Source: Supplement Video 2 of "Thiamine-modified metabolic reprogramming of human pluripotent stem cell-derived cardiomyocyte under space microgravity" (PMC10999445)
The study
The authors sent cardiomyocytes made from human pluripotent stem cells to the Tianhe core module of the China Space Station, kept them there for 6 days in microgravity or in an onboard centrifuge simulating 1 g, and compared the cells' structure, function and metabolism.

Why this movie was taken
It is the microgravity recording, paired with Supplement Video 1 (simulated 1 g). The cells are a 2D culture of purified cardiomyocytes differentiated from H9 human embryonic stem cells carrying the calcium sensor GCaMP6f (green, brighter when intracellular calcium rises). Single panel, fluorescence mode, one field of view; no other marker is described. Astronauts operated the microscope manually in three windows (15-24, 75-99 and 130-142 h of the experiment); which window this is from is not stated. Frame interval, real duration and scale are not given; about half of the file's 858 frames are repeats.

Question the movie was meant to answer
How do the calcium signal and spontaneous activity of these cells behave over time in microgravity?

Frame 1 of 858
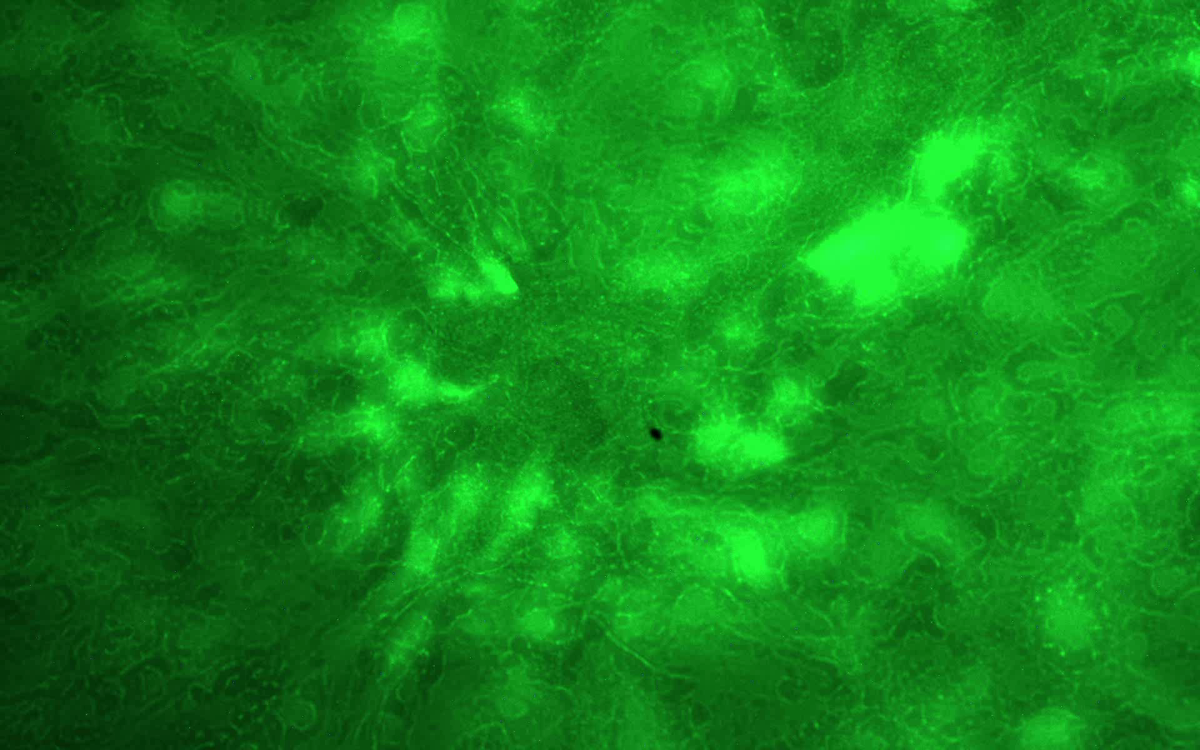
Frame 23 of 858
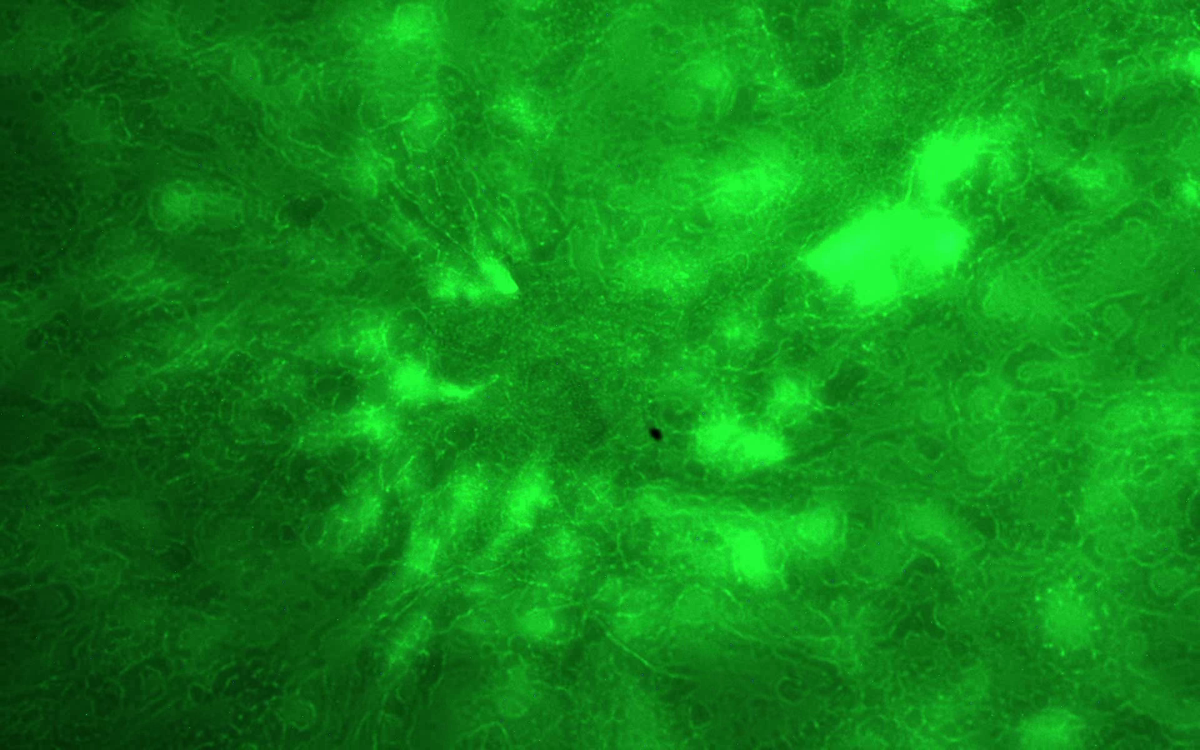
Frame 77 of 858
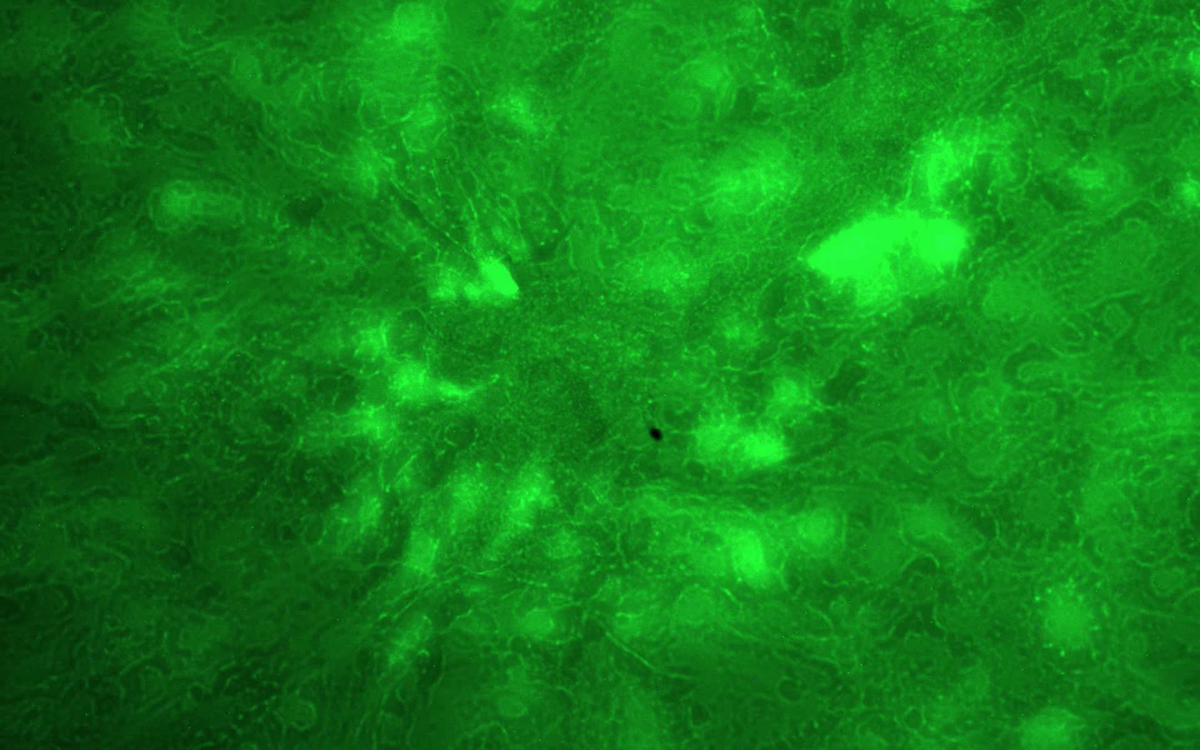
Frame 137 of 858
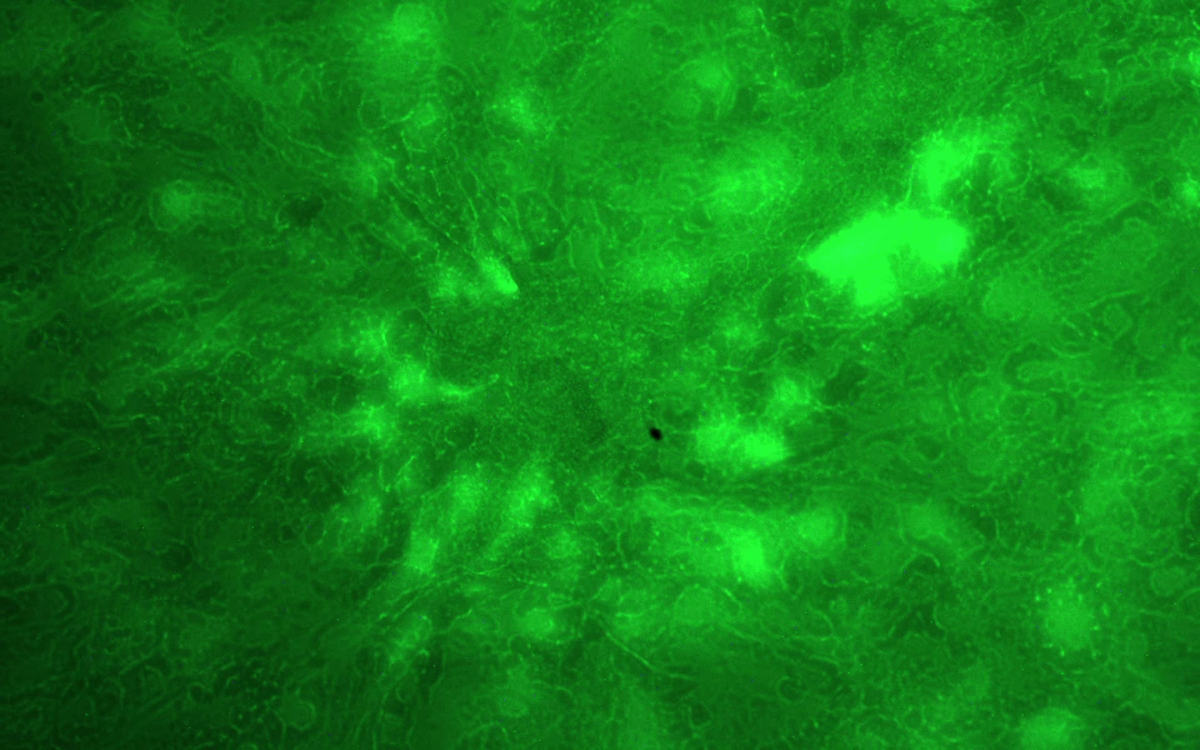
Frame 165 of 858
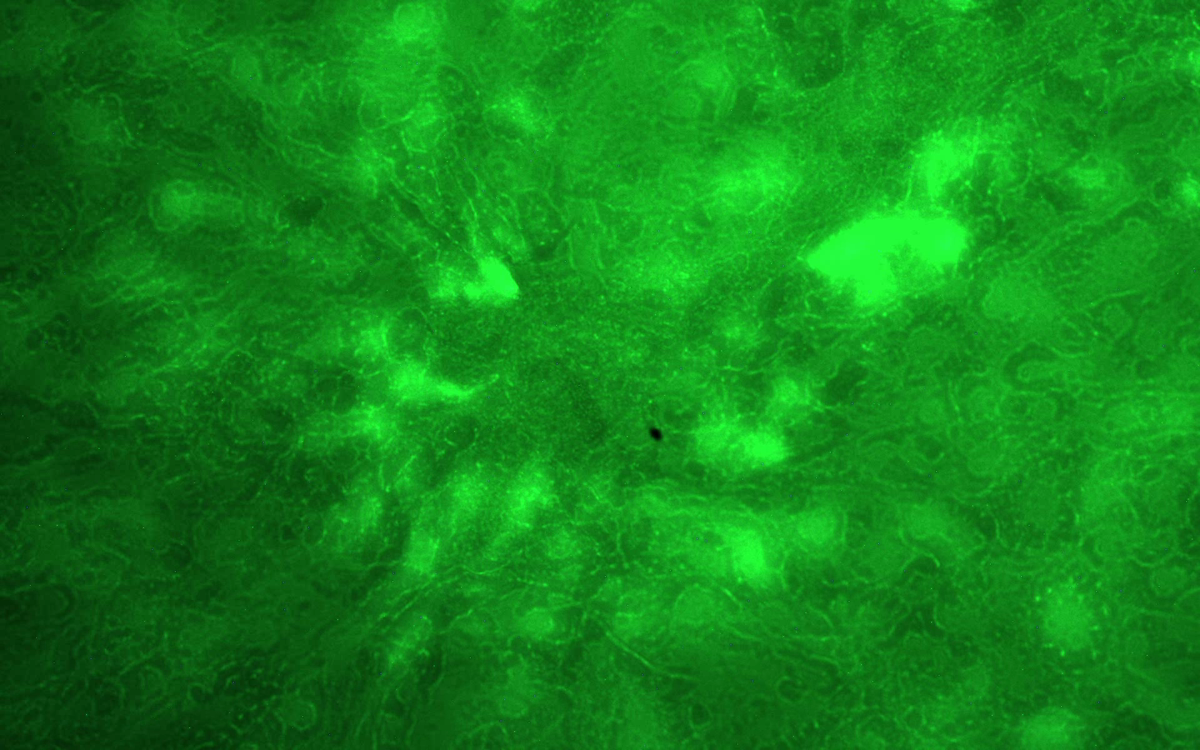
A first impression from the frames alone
A nearly calcium-silent island sits at the centre of a radial rosette of strongly cycling cells. The wedge-shaped cell, the tapering cell, the fan and fine strands are arranged radially around a granular area that changes little even when its rim saturates (frames 147, 343, 539, 759). Earlier measurement gave about a 6% rise there. Weak response and radial order together suggest one structure: a non-myocyte island, a very flat spread cell, a healed gap, or the footprint of an aggregate from which cells spread. The rim could be aligned by tension around a passive or stiff centre. This is inference; low sensor would look similar.

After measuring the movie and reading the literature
Calcium-quiet patch in a beating heart-cell sheet
In one filmed field of lab-grown human heart cells in orbit, a patch about 0.1 mm wide shows only faint calcium flashes while its neighbours flash strongly; similar quiet patches occur in the 1 g control, so it is probably a few non-muscle or sensor-poor cells, though nothing in the movie identifies them.

What cannot be tested comes first. Nothing in this field identifies the cells: there is no stain, no second calcium dye and one field per condition. The cause of the patch is inference.

What is seen is clear. The sheet beats together, and a granular patch about 0.1 mm across brightens far less than the cells around it. In 38 of 38 analysable beats it rises less than each of five comparison regions, on average 7% against 33-42% in four cycling regions. Its resting brightness is ordinary and it is not saturated. In the beat difference image it is a sharply bounded, branching dark shape. The ring around it flashes more strongly than 300 shifted rings.

Nearly silent is fair; silent is not shown. The faint central signal starts with the sheet, but lasts longer than in its neighbours, and longer than a blurred copy of them in 30 of 38 beats. Scattered light alone therefore does not fit fully. A weak, slow signal of its own or video compression could explain it.

The rosette is weaker than it looks. Radial order near the patch is just above shuffled orientations (p = 0.01-0.04), the control comes close (p = 0.07-0.09), and the sector above the patch is reversed. The test of the tension idea came out against it: no rim pull was found around the centre, though an injected half-pixel shift was recovered.

The patch is not special to microgravity. Counted alike, each movie has 12 quiet patches above the size limit, and the 1 g movie has the largest, although some there lie in dim areas. A strong rim occurs in 2 of 12 here and 1 of 12 at 1 g, so patch and rim do not generally go together.

The ordinary reading is a few flat residual non-myocytes or sensor-poor myocytes; weakly cycling myocytes are a serious rival. About 5% of the authors' cells were cTnT-negative, and silencing of a knocked-in calcium sensor is documented in another line.

Fig. 1c displays this dark centre and bright ring without comment. Stained flight cells in Fig. 1l are other fields; one 1 g panel also shows fibres fanning from a node. I found no paper describing this arrangement in few searches. What is left as new is one example of unknown cause, so interest is low. The next step is to count patches, rims and orientation in all stored 1 g and microgravity recordings, and stain matched fields for troponin and the sensor.

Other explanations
1) Thin or poorly cycling myocytes with a real but weak and slower transient (about 22%): for, the longer central signal and onset with the sheet; against, about fivefold deficit with a sharp edge, and faint compressed signals may look prolonged (a quiet 1 g patch has width 5.0). 2) Healed gap or aggregate footprint (about 7%): for, strong rim and partial radial order; against, reversed order above the patch and no history to test. 3) Passive or stiff centre organising the rim by tension (about 2%): the test came out against it. Centre moves 0.16-0.19 px per beat; mean radial motion 0.04-0.07 px at 70-160 px lies within positions elsewhere (-0.125 to 0.125), while an injected 0.5/0.3 px shift was recovered. Motion hidden by compression is not excluded. 4) Optical or display artefact (about 1%): the speck at (655,433) is at the same pixels in both movies, the patch is not; no saturation in the core.

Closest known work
Nearest opened: PMC7401084, a calcium sensor (R-GECO) knocked into AAVS1 in hiPSC and variably silenced on cardiomyocyte differentiation. Same: sensor-poor myocytes arise. Differs: other sensor and line, and no spatial patch with a strong rim in passages read. PMC9299844 (opened): cell-to-cell calcium differences in hiPSC-CM sheets, and a model where low-calcium cells are stretched by neighbours; that stretch was not detected here. PMC8262347 (opened): metabolic selection, >94% cTnT-positive, non-myocyte death leaves holes before replating; differs, no quiet patch in the replated sheet in passages read. PMC4632504 (opened): myocyte-fibroblast co-culture; no radial rim in passages read. PMC6811548 (listing only): clusters around pacemaker cells. Left as new: one example of a quiet patch with a strong rim and partial radial order, cause unknown.

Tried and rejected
Fine-texture gain to split haze from own signal: uninformative, also low in strongly cycling areas. First flow estimate was dominated by saturated cells, replaced by masked flow with injected shift. First radial score was pulled by bright cells in both movies, replaced by a masked score with shuffle null. Pure haze as full account of the central signal: weakened by its longer duration. Bright rim as a general feature of quiet patches: rejected, 3 of 24.

